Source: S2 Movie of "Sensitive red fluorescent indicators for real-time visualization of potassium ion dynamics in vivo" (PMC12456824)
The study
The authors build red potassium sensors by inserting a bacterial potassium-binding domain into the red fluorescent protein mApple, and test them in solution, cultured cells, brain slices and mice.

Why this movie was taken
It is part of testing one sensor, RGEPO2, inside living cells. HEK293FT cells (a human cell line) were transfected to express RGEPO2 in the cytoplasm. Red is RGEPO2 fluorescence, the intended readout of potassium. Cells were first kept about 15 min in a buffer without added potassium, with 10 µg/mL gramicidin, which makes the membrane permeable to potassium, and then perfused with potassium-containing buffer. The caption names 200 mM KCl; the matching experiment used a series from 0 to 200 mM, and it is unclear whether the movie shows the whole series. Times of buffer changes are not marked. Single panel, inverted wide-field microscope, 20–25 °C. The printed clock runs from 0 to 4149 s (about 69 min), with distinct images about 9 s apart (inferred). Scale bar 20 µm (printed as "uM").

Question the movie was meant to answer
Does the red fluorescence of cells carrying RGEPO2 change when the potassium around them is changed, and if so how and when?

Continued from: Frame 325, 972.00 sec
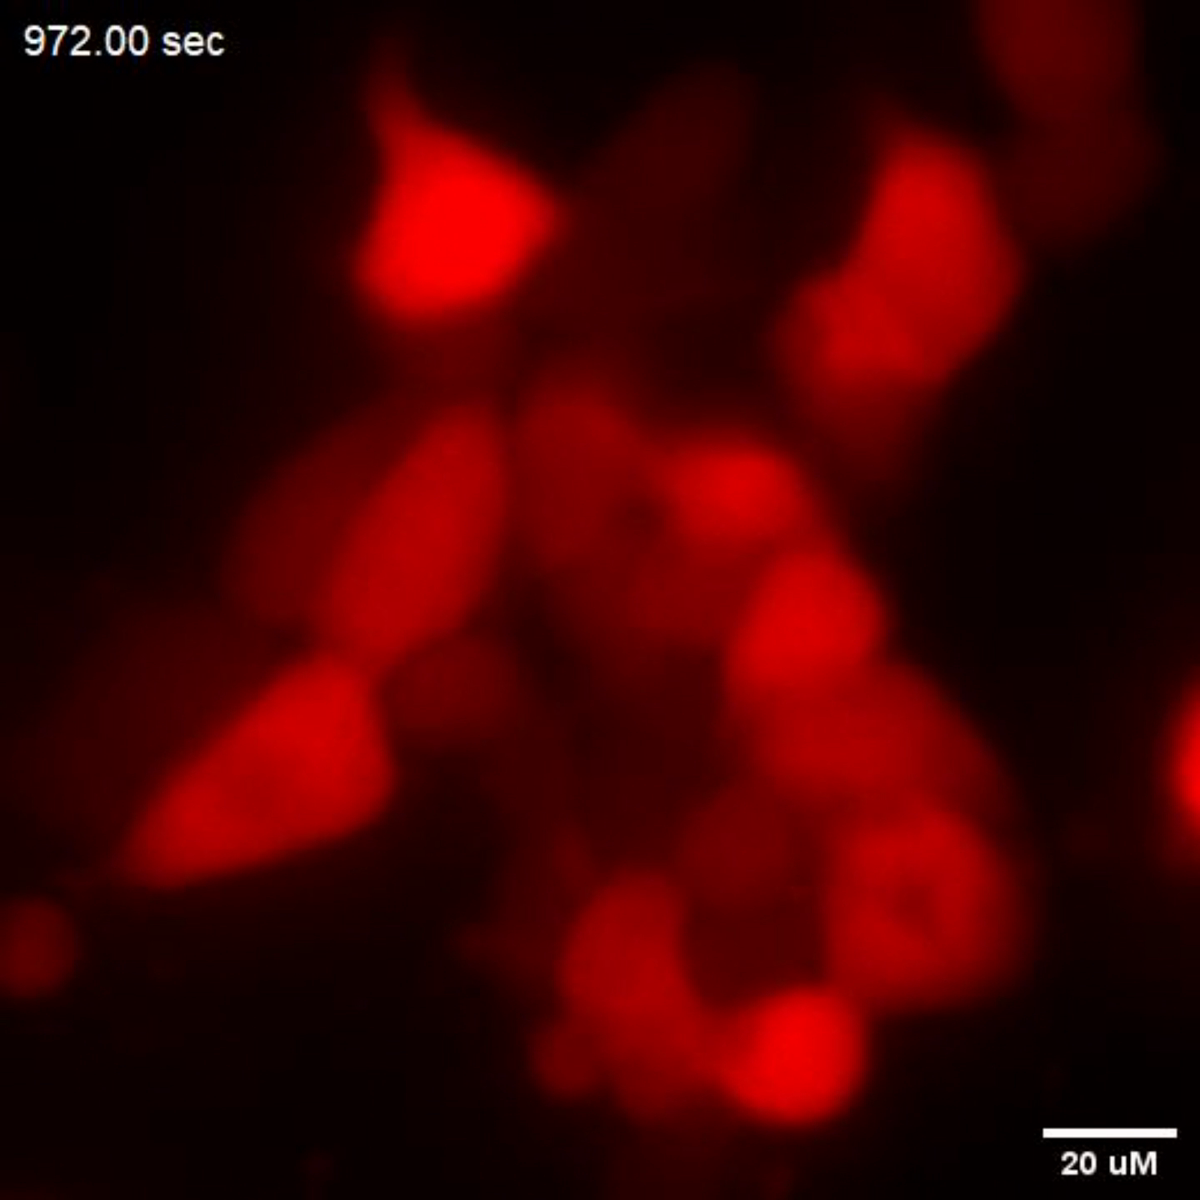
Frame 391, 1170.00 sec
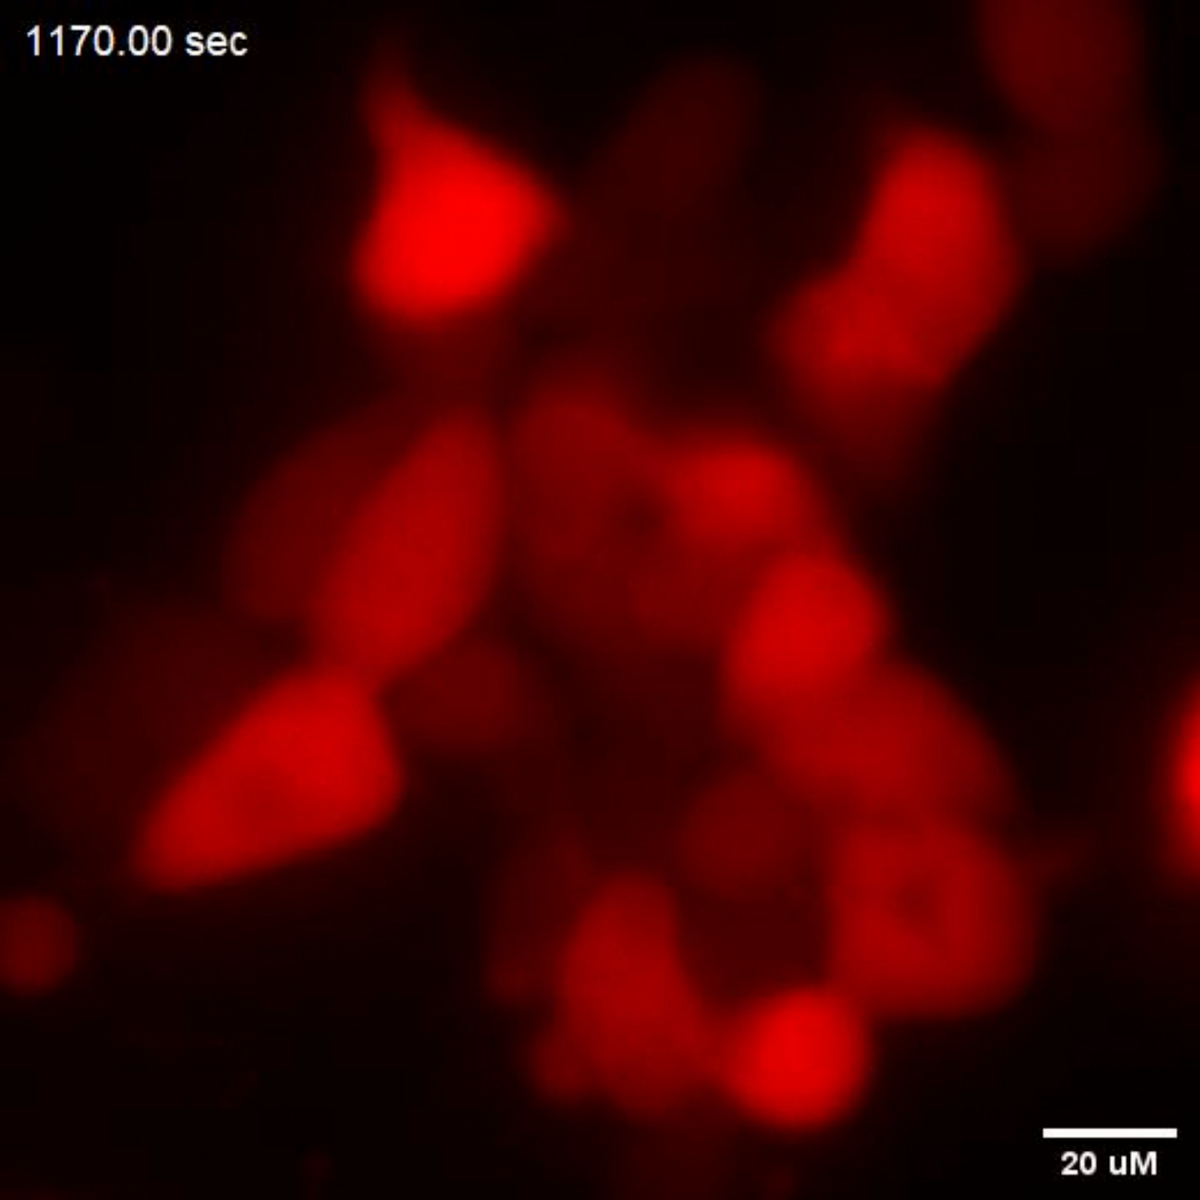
The cells show no clear new RGEPO2 step; dim cells hold within a few percent of their 972 s level, ending perhaps 2–3% higher by 1161 s. The slightly dimmer look at 1170 s is shared equally by the whole field and lasts one image, so it reflects illumination and not a loss of potassium. With gramicidin still conducting, cytoplasmic potassium has probably settled near the bath level. Over these 200 s bleaching and sensor leakage must be small, because either would have lowered the signal.

Shape keeps changing slowly while the signal stays nearly flat, so the two are partly uncoupled. The tail of the spindle-shaped cell becomes too faint to follow as its body rounds off, the lower column cell widens toward the open gap, and a dim cell inside the group becomes rounder, consistent with continued swelling and loosening adhesion. A faint projection beside the lower column cell, clear by 1161 s, may be an early bleb or passing material. No further cell bursts, and the bright cell beyond the gap stops advancing.

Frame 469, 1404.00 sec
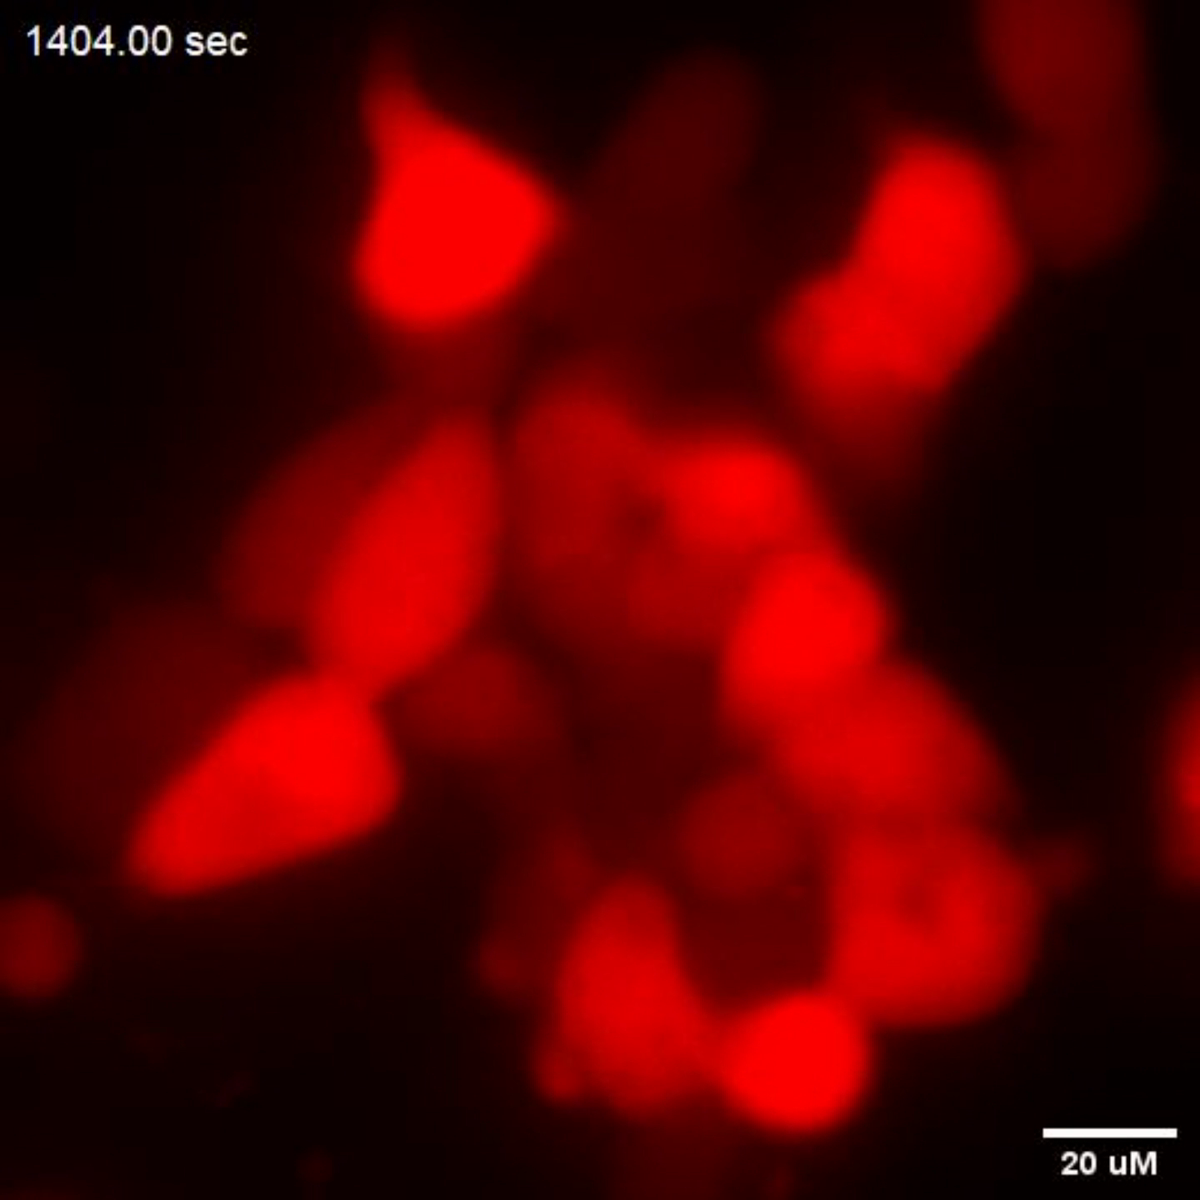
The cells brighten in one shared, continuous rise. Nearly every cell, bright or dim, starts upward by about 1180 s and climbs without a pause to about 1323 s, gaining close to 30% in dim cells, and then holds level to 1404 s. The size of the gain is similar in dim cells scattered across the field. A shared rise ending in a plateau fits an increase in bath potassium, with gramicidin letting cytoplasmic potassium follow and more sensor bind it, though no switch is marked. The sensor therefore had unused range at the previous level. The 2 min climb is slower than the jump just after 495 s, which gradual exchange of the chamber fluid could explain. A pH change with each buffer remains possible.

Cell outlines barely change during this rise, so swelling is a poor explanation here and sensor binding a better one. The brightest cells now look saturated on the display, hiding part of their rise.

The projection beside the lower column cell persists and becomes clearer, favouring an attached bleb or process over passing material. No further cell bursts.

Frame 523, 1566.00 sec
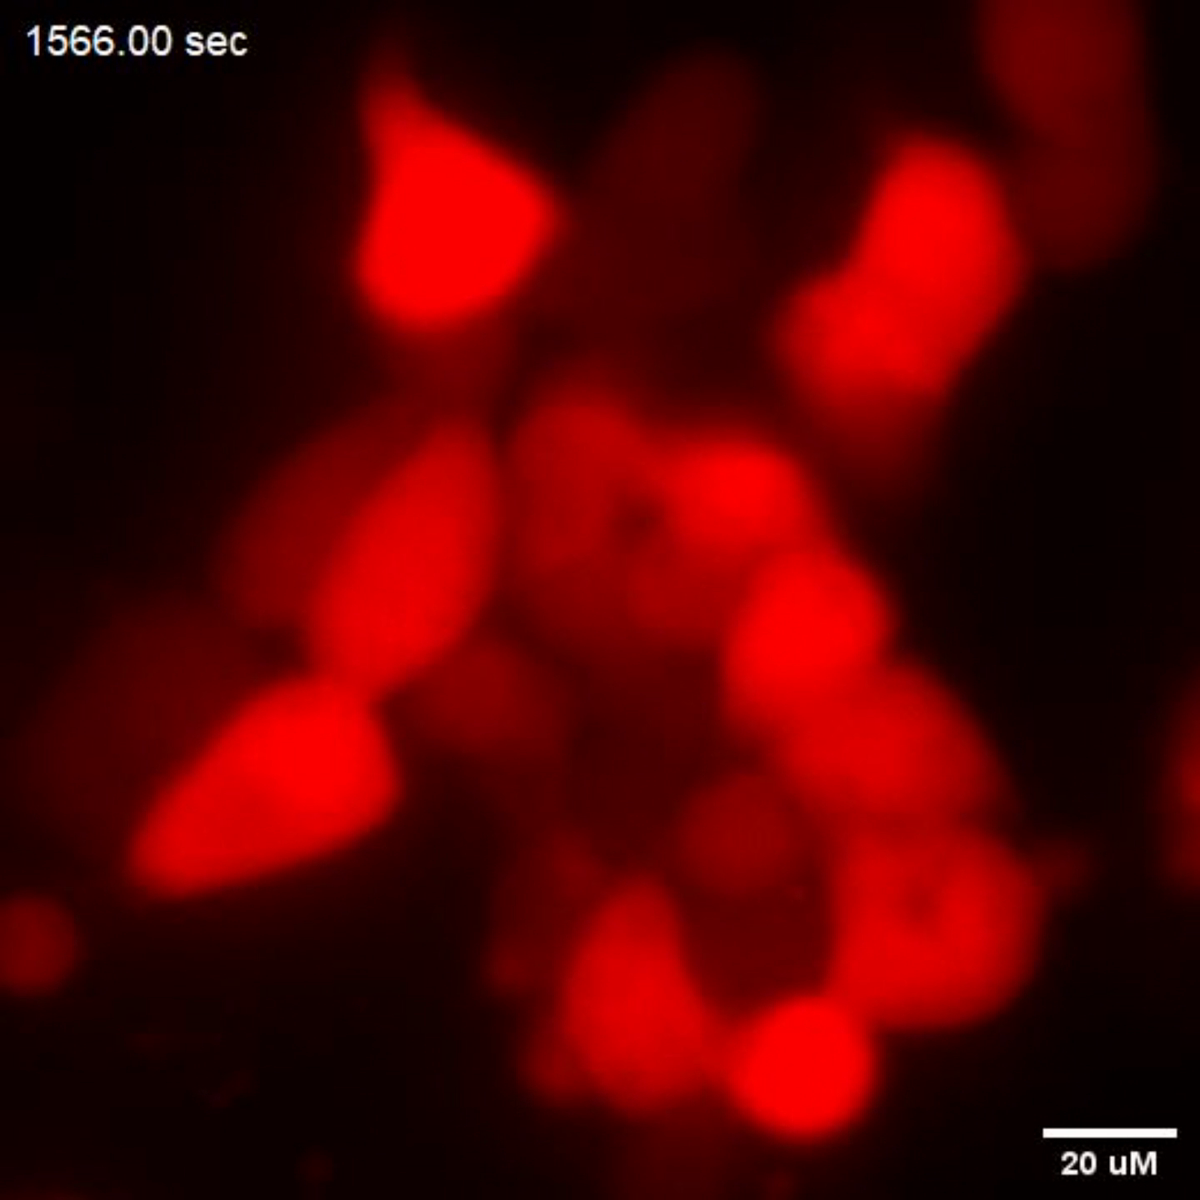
The cells hold the level reached after the last step: RGEPO2 shows no further shared rise and no measurable sag, staying within about 1% in the dim cells through 1566 s. With gramicidin still open, cytoplasmic potassium has probably equilibrated with an unchanged bath. The flatness over more than 150 s also shows that bleaching and sensor leakage are very slow under this exposure, which makes ordinary bleaching a weak explanation for the large fade during the first few minutes. The brightest cells are still saturated on the display, so their flatness says little. This plateau does not show that the sensor is saturated, since a steady bath would look the same.

Cell shape has also nearly settled. The compact cell shifts slightly, and the small bleb-like bulge on its neighbour becomes less distinct, through partial retraction or a change in focus. The projection beside the lower column cell persists. The cell beyond the open gap gradually dims and withdraws at its visible edge, probably by moving or rounding. No further cell bursts, so swelling is probably slow or near balance.

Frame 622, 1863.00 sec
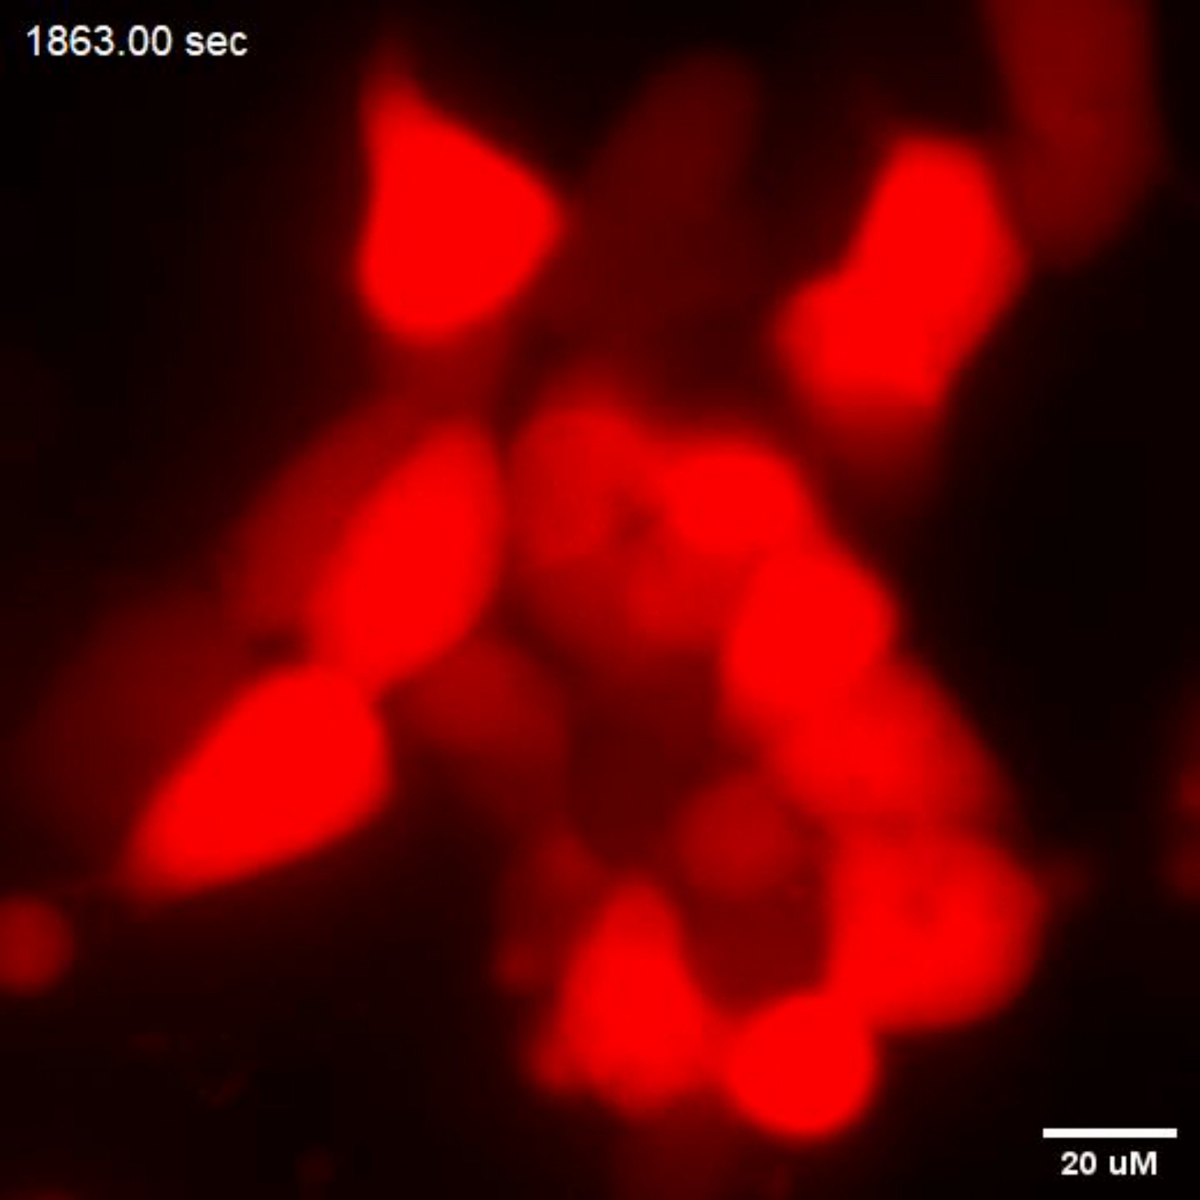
The cells brighten again, so RGEPO2 still had room to respond and the last plateau was not sensor saturation. The signal stays flat through about 1611 s, rises by roughly a fifth in dim cells by 1700 s, then climbs a little further to about 1800 s and holds to 1863 s. A shared rise fits more potassium entering through gramicidin after another increase in the bath. The later, smaller climb could be a second increase or slow equilibration; a pH shift also remains possible.

More of the bright cells are now clipped on the display, including much of the spindle-shaped cell, so the dim cells inside the group are the better readout, and they rise too.

Cell outlines change little. Dark gaps between some neighbours become clearer, which argues against renewed swelling as the cause, though focus may contribute. A faint thread shows again at the spindle-shaped cell's tip, so part of its tail still reaches the glass or has come back into focus. No further cell bursts.

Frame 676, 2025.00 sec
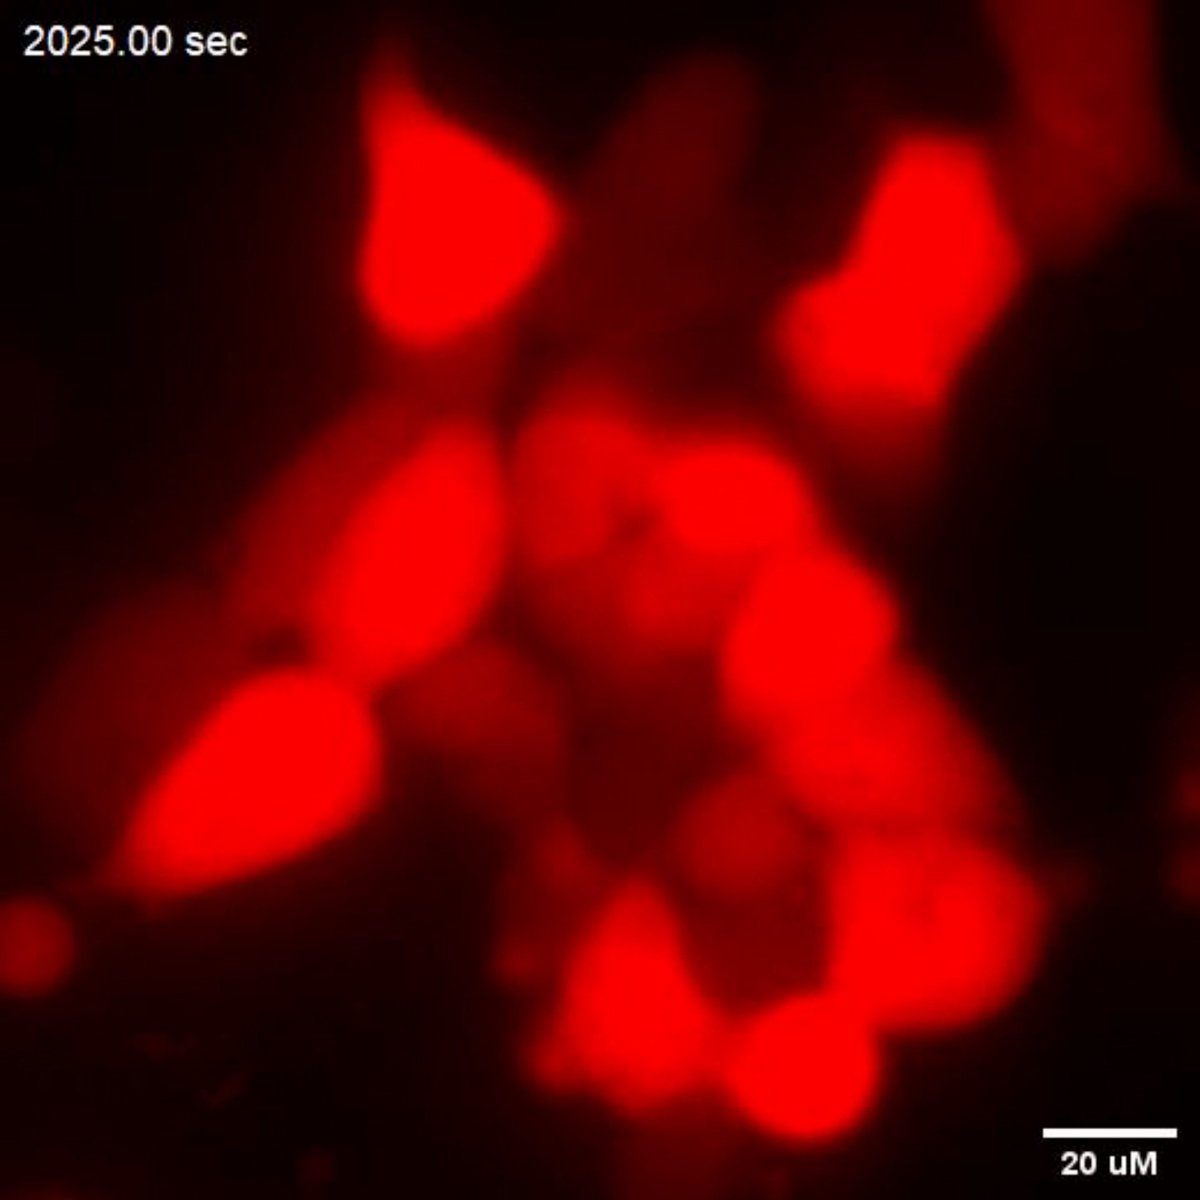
The cells hold the level reached after the last rise, with no further shared step: RGEPO2 stays flat within about 1% through 2025 s, apart from a brief field-wide brightening of about 5% near 1900 s that is gone within about 30 s. It is best judged in the dim cells beside the spindle-shaped cell and inside the group. A bump so short and even is more likely a flicker of illumination than potassium entering and leaving. With gramicidin still conducting, cytoplasmic potassium has probably equilibrated with an unchanged bath. The flatness also gives no sign of slow equilibration continuing beyond about 1800 s. It does not show sensor saturation, a reading that earlier plateaus have already contradicted, and the clipped bright cells cannot report a small change.

The cells' shapes are also close to steady. The spindle-shaped cell shifts slightly toward its tapered end, drawing back a little from its neighbour's side, and the compact cell looks marginally wider, so any remaining swelling is slow. Sensor stays inside and no further cell bursts, so most membranes still retain protein despite being freely permeable to small cations.

